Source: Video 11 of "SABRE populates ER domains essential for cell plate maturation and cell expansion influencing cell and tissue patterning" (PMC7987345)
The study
The authors delete the single SABRE gene in the moss Physcomitrium patens and use live imaging to ask what it does in cell growth and division.

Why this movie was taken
To follow nuclei in tip-growing apical cells of protonemal filaments before and after division. NLS-GFP-GUS marks nuclei (green, or gray in the track panels); SNAP-TM-mCherry marks the plasma membrane (magenta). Five columns, left to right: control in colour, the same control with nuclear tracks, sabre null 1 in colour, the same cell with tracks, and sabre null 2 in colour only. The growing tip is at the top. Tracks are already drawn in the first frame: blue is the mother nucleus, red and green the daughters. The caption gives red as apical and green as subapical, but in the last frame green ends at the upper nucleus, so check this. Maximum projections of confocal Z-stacks every 5 min; printed clock 0 to 750 min; scale bar 10 µm. The sabre null 2 panel is blank in the last frame.

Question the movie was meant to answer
How do nuclei move in growing and dividing apical cells with and without SABRE?

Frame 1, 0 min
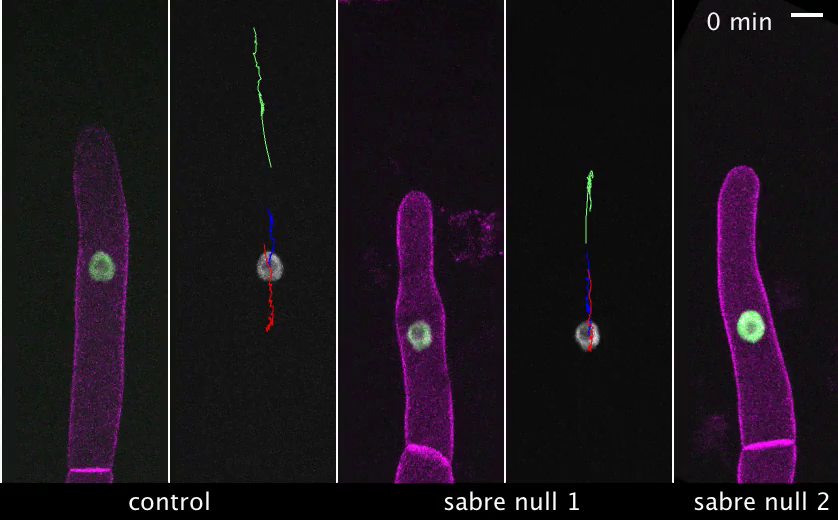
Each filament ends in an apical stem cell that elongates by adding membrane and wall at its tip, then divides across its axis, leaving a new tip cell and a subapical cell. In moss protonemata, work elsewhere shows that microtubules and their motors carry the nucleus forward with the growing tip, and that a phragmoplast builds the new wall between the daughters after mitosis. Deleting SABRE tests whether growth, nuclear travel or wall-building depends on it.

All three apical cells are now undivided and in interphase. Each holds one nucleus whose intact envelope retains NLS-GFP, with a darker centre that is probably the nucleolus, and SNAP-TM-mCherry outlines one uninterrupted compartment down to the older cross-wall. The control cell is longer, roughly 105 µm against about 80 and 85 µm in the nulls, yet all nuclei sit some 43–49 µm behind the tip, so starting nuclear position gives no clear sign of a defect. Null 1 has an uneven width, though one cell cannot tie that to SABRE.

The tracks are the future paths: the mother nucleus will move tipward in both tracked cells. Green lies nearer the tip, suggesting it marks the apical daughter, contrary to the caption.

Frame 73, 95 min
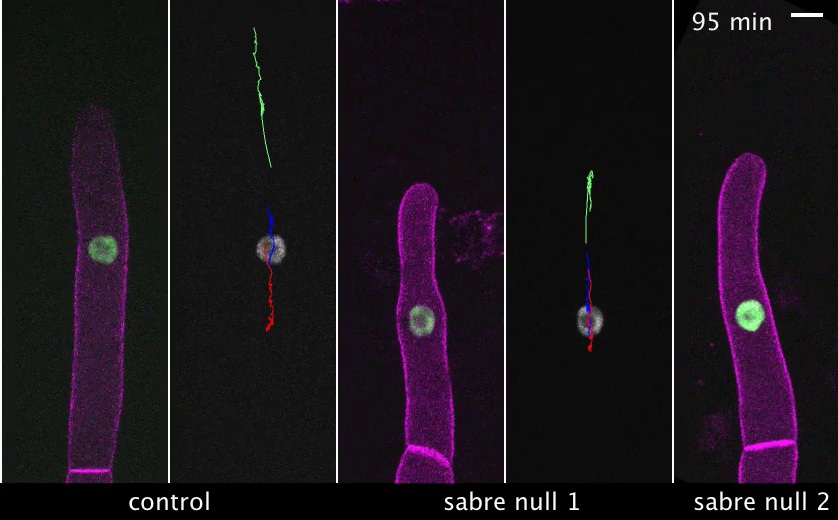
All three apical cells stay in interphase and keep elongating, and their nuclei travel forward with the tips. NLS-GFP remains confined to one rounded nucleus per cell, so no envelope has broken down, and no new cross-wall appears. Measured against the stationary old cross-walls, the control tip advances about 6–7 µm (roughly 4 µm/h), null 2 about 4 µm and null 1 only 2–3 µm. Both nulls grow more slowly, as expected if SABRE supports tip expansion, though three cells cannot establish that.

Nuclear travel does not fall in proportion: the nuclei move about 5–6, 3–4 and 4–5 µm in control, null 2 and null 1. Null 1's nucleus therefore gains slightly on its slow tip. Null 2's nucleus slips back 2–3 µm between 15 and 30 min, then recovers, suggesting opposing forces, probably from microtubule motors, rather than passive carriage. Forward transport before division evidently does not require SABRE.

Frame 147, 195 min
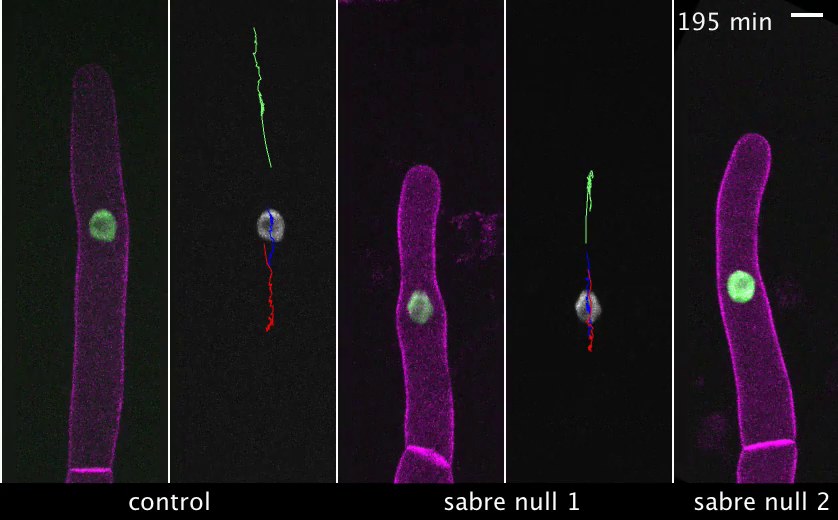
All three apical cells are still growing in interphase: each nucleus retains NLS-GFP and no new cross-wall appears. Tip expansion has sped up in all of them. The control tip adds about 13 µm (8 µm/h) and each null about 6 µm, so growth without SABRE continues at roughly half the control rate, in these few cells.

The nuclei do not simply copy their tips. The control nucleus advances about 7–8 µm and falls further behind, to about 50 µm from the tip. Null 1's nucleus moves about 4 µm in all: it advances until 160 min, slips back about 2 µm by 180–185, then moves forward again, so it loses part of its earlier gain on the tip. Null 2's nucleus covers about 9 µm, outpacing its tip: it pauses from 130 to 160 min, then jumps about 4 µm by 180 min, while the tip extends steadily.

Such stop-and-go motion with reversals strengthens the case for active transport, probably motors on microtubules, which still works without SABRE. Null 1's nucleus also becomes more pointed at its sides, possibly from cytoskeletal pulling or rotation.

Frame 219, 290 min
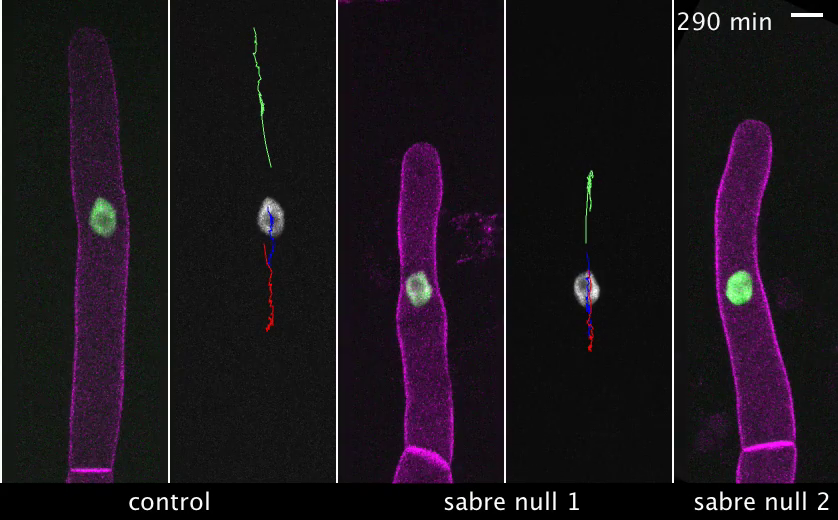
All three apical cells remain in interphase, with NLS-GFP held in one nucleus each and no new cross-wall, but tip growth and nuclear travel have uncoupled further. The control tip adds about 12 µm while its nucleus wavers and nets only 2–3 µm, so it now trails by roughly 60 µm. Null 1 speeds up slightly, extending about 7 µm; null 2 slows to 4–5 µm.

Null 1's nucleus first slips back about 2 µm by 210 min, then advances nearly 8 µm, almost keeping its distance from the tip. Null 2's nucleus creeps forward until about 240 min, then gives that ground back while its tip still grows. Reversals during continued growth fit competing forward and rearward pulls, probably from motors on microtubules, and these persist without SABRE.

The control nucleus now tapers toward the tip, so pointed nuclei are not peculiar to the mutants; local pulling on the envelope is one possible cause. Where each nucleus settles will probably position its division.

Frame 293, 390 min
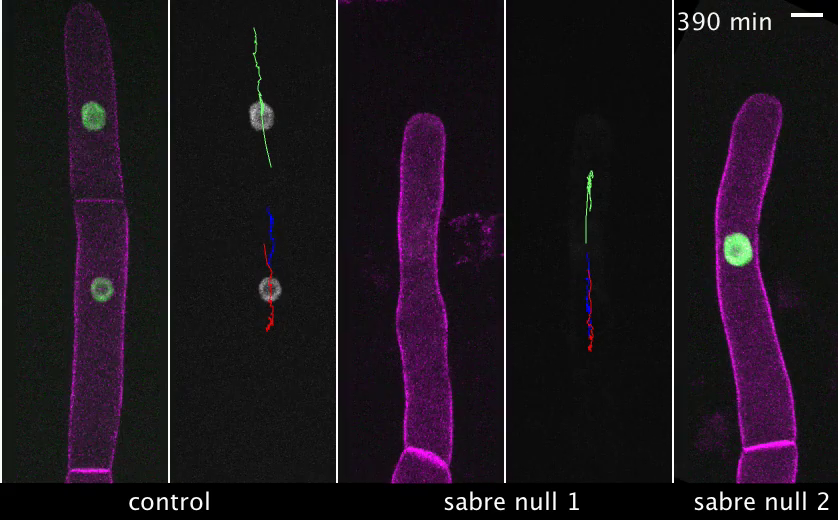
The control cell divides while null 1 is only now entering mitosis and null 2 is still in interphase. The control nucleus first rounds up and moves about 3 µm tipward in 10 min, then loses NLS-GFP between 300 and 305 min, as expected when its envelope breaks down. Two daughters begin re-importing it at 330 min, and a faint new SNAP-TM-mCherry cross-wall appears between them at 335–340, within about 2 µm of the nucleus's last position, supporting the idea that nuclear position sets the division site. The apical daughter races forward at about 0.9 µm/min until 350 min, then drifts back about 4 µm; the subapical daughter retreats more steadily. They end about 54 µm apart, probably carried by motors on microtubules. The upper nucleus lies on the green track, so the caption's colours are reversed.

Null 1's nucleus likewise rounds up and jumps about 5 µm tipward from 375 min before losing NLS-GFP between 385 and 390, so neither this move nor mitotic entry requires SABRE. Null 2's nucleus advances about 12 µm in jumps with one slip back. All three tips add 8–9 µm: the control's extension roughly halves from about 320 min, during its division, so its growth advantage disappears.

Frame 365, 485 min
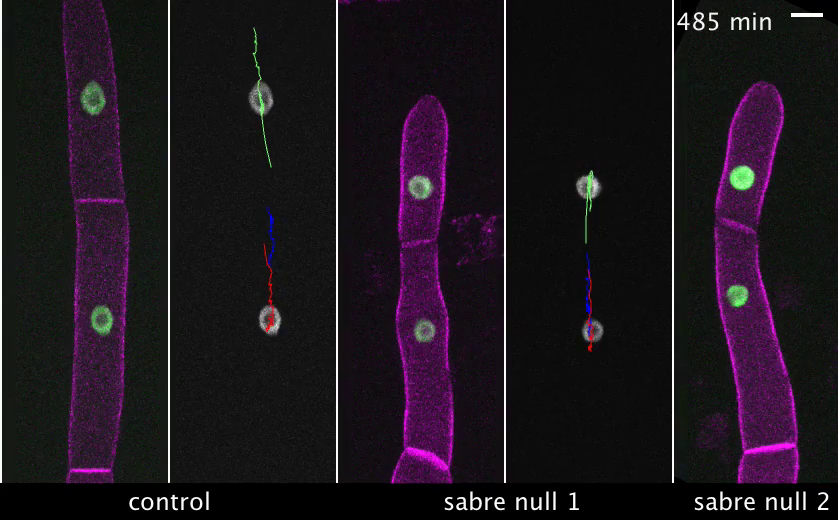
Both nulls complete division: their daughter nuclei rebuild import-competent envelopes, separate, and are partitioned by a new wall. Null 2's nucleus rounds up and moves tipward, then loses NLS-GFP between 395 and 400 min; daughters reappear from about 410 min in null 1 and 420 in null 2. Each null thus spends roughly 20 min without nuclear NLS-GFP, no longer than the control's 25, so mitosis here shows no delay. A faint SNAP-TM-mCherry cross-wall spans null 1 by about 420–425 min and null 2 by 430, then strengthens, probably as membrane accumulates. Null 2's wall tilts with its bent filament. SABRE is therefore not absolutely required for mitosis or wall formation, though two cells cannot exclude occasional failures.

The daughters reach about 45 µm apart in null 1 and 37 µm in null 2, against about 55 µm in the control at the same stage; the control's longer cells may partly explain this. From about 440–450 min both apical daughters slip back, by about 4 and 2 µm, as the control's did, while the subapical daughters continue away from the wall.

Both null tips almost stop growing as division finishes, from about 415 to 440 min in null 1 and to 460 in null 2, then resume, and null 1's becomes pointed.

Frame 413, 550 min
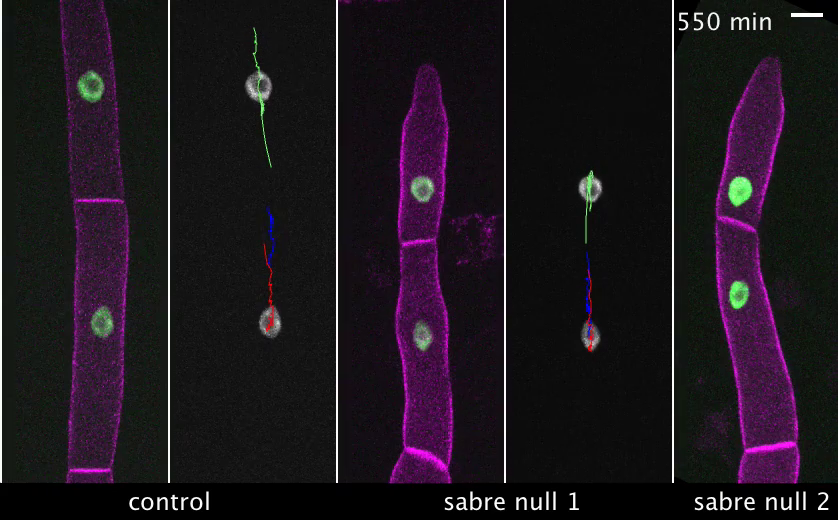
Without SABRE, both apical daughter nuclei now swing deep toward the new cross-wall and then turn back. Null 1's nucleus retreats another 8 µm by 505–510 min and is back near its starting position by 540. Null 2's drops about 9 µm between 495 and 505 min, lies against the new wall until about 535, and has recovered only half that distance by 550. Counting their earlier slips, each has retreated about 11 µm, against about 4 µm for the control's apical daughter at the equivalent stage, so this looks like an exaggeration of a normal rearward phase. The control's daughter, long past that phase, advances smoothly by 3–4 µm.

All nuclei keep NLS-GFP, so these are movements of intact interphase nuclei. Both null apical nuclei taper toward the wall, which suggests a rearward pull, and the subapical daughters shift little, which argues against filament drift. Transport evidently works, but its forward and rearward pulls are poorly balanced, probably through altered microtubules.

The nulls' tips meanwhile extend about 10 and 8 µm, their fastest growth so far, and go on narrowing, as if expansion were confined to a smaller apical zone. Nuclear retreat therefore does not stop tip growth. The control's tip lies outside the view, so its shape cannot be compared.

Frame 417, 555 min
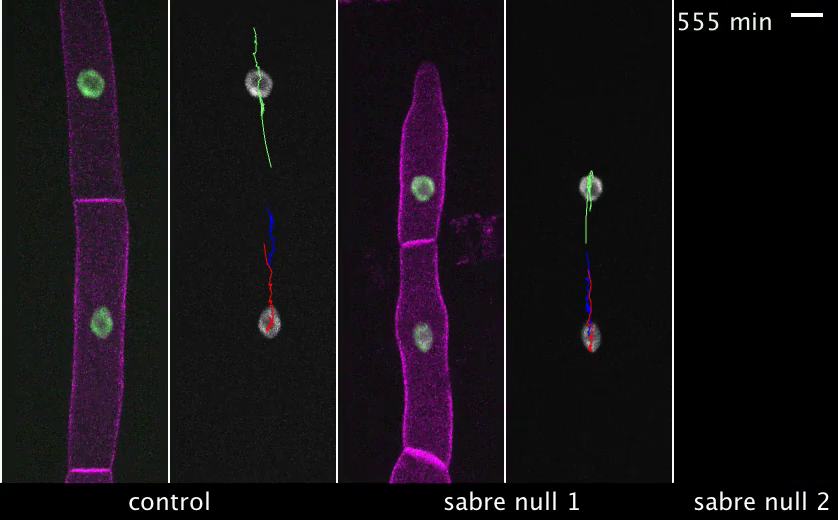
In the two filaments still recorded, nothing changes beyond steady interphase behaviour. The nuclei keep NLS-GFP and the cross-walls stay in place. The control's apical daughter nucleus edges about 1 µm tipward, continuing its smooth advance. Null 1's apical nucleus and its tapered tip each move forward by only about half a micron, close to the measurement limit, while both subapical nuclei stay put. Null 1's nucleus therefore holds the position it recovered after its retreat, which suggests the forward and rearward pulls on it have come back near balance, at least over these five minutes.

Null 2 goes blank because its recording ends, not because the cell dies or loses signal. When last seen its apical nucleus was still only about 10 µm ahead of the new wall and tapered toward it, possibly under a residual rearward pull. Whether it would have recovered fully is unknown, so from here the mutant evidence rests on one cell.

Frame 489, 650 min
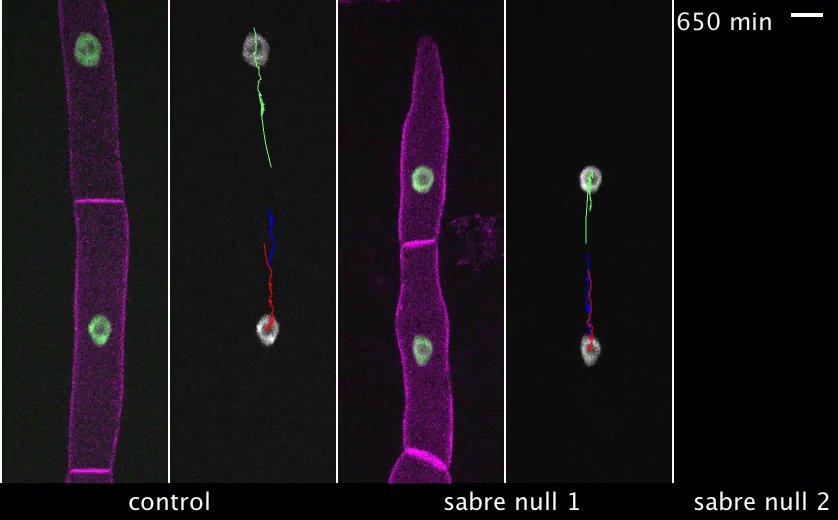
The nuclei in both filaments are now moving steadily apart in interphase, and null 1's apical nucleus does not repeat its swing toward the wall. The control's apical daughter advances about 11 µm tipward, fairly evenly, while its subapical sister settles about 2 µm rearward. Null 1's tip adds about 8 µm (5 µm/h, slower than just before), but its apical nucleus gains only about 3 µm, about half of it in the first ten minutes and the rest after 620, and now trails by about 45 µm instead of 40. Forward transport therefore works without SABRE, though it lags behind growth here; the control's tip is out of view, so its own lag cannot be compared.

Null 1's subapical nucleus stays still until 600 min, then shifts about 4 µm rearward, most of it by 620, and ends tapered toward the old wall, which fits a localized pull, probably by microtubule motors. The shoulder of null 1's apical cell stays fixed while the narrow region beyond it lengthens, so expansion remains confined to the apex.

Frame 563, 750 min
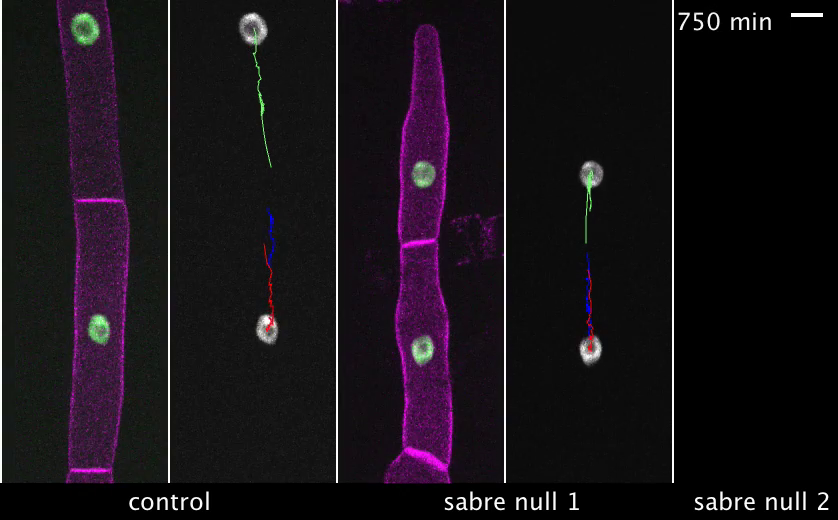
Null 1's tip growth is running down while the control's apical nucleus keeps travelling. Null 1's tip adds only about 4 µm, nearly all by about 700 min, then almost stalls. Its apical nucleus gains about 2 µm by 715 min and slips back roughly 1 µm, close to the measurement limit, now trailing the tip by about 47 µm. The control's nucleus advances about 6–7 µm, a little over half its previous pace. Both subapical nuclei hold position, and null 1's loses some of its taper, as if the pull on it had eased. All nuclei retain NLS-GFP and no further walls appear.

The sisters end about 95 µm apart in the control and 55 µm in null 1. The control's earlier division does not explain this: at the same age after division, about 660 min, its sisters were already some 88 µm apart. The shortfall is mainly apical, since null 1's apical nucleus sits only about 21 µm past the new wall against about 48 µm in the control at that age. Overall, these cells without SABRE grow slower than the control before division, yet transport nuclei and divide. The clearest difference is the exaggerated retreat of the apical nucleus after division, probably reflecting disturbed microtubule-based balance, which this movie cannot test.

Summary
A moss apical cell elongates at its tip, positions its nucleus by transport, then divides, leaving a subapical cell behind. From 0 to 290 min all three cells grow in interphase, the nulls at about half the control's rate. Their nuclei advance with pauses and reversals, as expected if opposing pulls, probably from microtubule motors, act on them. Each nucleus then rounds up, moves 3–7 µm tipward within about 15 min, and loses NLS-GFP as its envelope presumably opens: by 305 min in the control, 390 in null 1 and 400 in null 2. Daughters reappear 20–25 min later in all three and a cross-wall follows within about 10 min. Tip growth slows around division in the control and almost stops after mitosis in the nulls, which then resume with tapering tips. All daughters first separate, then each apical one retreats: about 4 µm in the control, about 11 µm in the nulls (440–510 min). Null 2's recording ends after 550 min. By 750 min sisters lie about 95 µm apart in the control and 55 µm in null 1, whose tip has nearly stalled.

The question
The movie answers partly. Before division, nuclei move tipward with or without SABRE, roughly 18 µm in the control and 26 µm in the nulls, though the nulls had longer to do so (last intact at 300, 385 and 395 min). After division the apical nucleus makes the same three moves in every cell: a fast advance, a retreat and, in the control and null 1, a slow re-advance, which null 2 had only begun when last seen. Without SABRE the retreat is nearly three times as large and carries null 2's nucleus to the wall. A companion movie of the same study shows a small retreat in its control and large ones in two more nulls. Transport and its sequence therefore persist, but its balance after division appears impaired. At the same age after division, null 1's apical nucleus lies 21 µm past the wall against 48 µm in the control. One control, two nulls, different cell sizes and null 2's early end limit this. The last frame confirms that green marks the apical daughter.

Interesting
1. Both null tips pause after mitosis and then narrow from about 480 min, during their nuclear retreat and fastest growth. A cytoskeletal change could shrink the growth zone, or the cells may be turning into caulonemata, which are thinner and faster growing (PMC3476433). A direct link to the nuclear swing is doubtful, because nulls in a companion movie retreat with blunt tips; the control's tip is out of view here. Image microtubules and apical actin in many whole cells, then depolymerise each.

2. All three nuclei round up and jump tipward just before NLS-GFP disperses, and each wall forms 2–5 µm beyond the last intact nucleus. The jump is clear; it may reflect a prophase microtubule array, and the remaining offset could be continued movement or a shift of spindle or phragmoplast. In moss, microtubules with TPX2 cap the apical side of the prophase nucleus (PMC9072379), a candidate for the pull. Image tubulin with the nucleus at one-minute intervals.

3. Null 1's subapical nucleus stays still, shifts about 4 µm rearward between 600 and 650 min, tapers toward the old wall, then partly rounds up. This could be a transient local pull, but rotation in projection could mimic it; confidence is low. Image the envelope and microtubules in 3D, and inhibit kinesins.

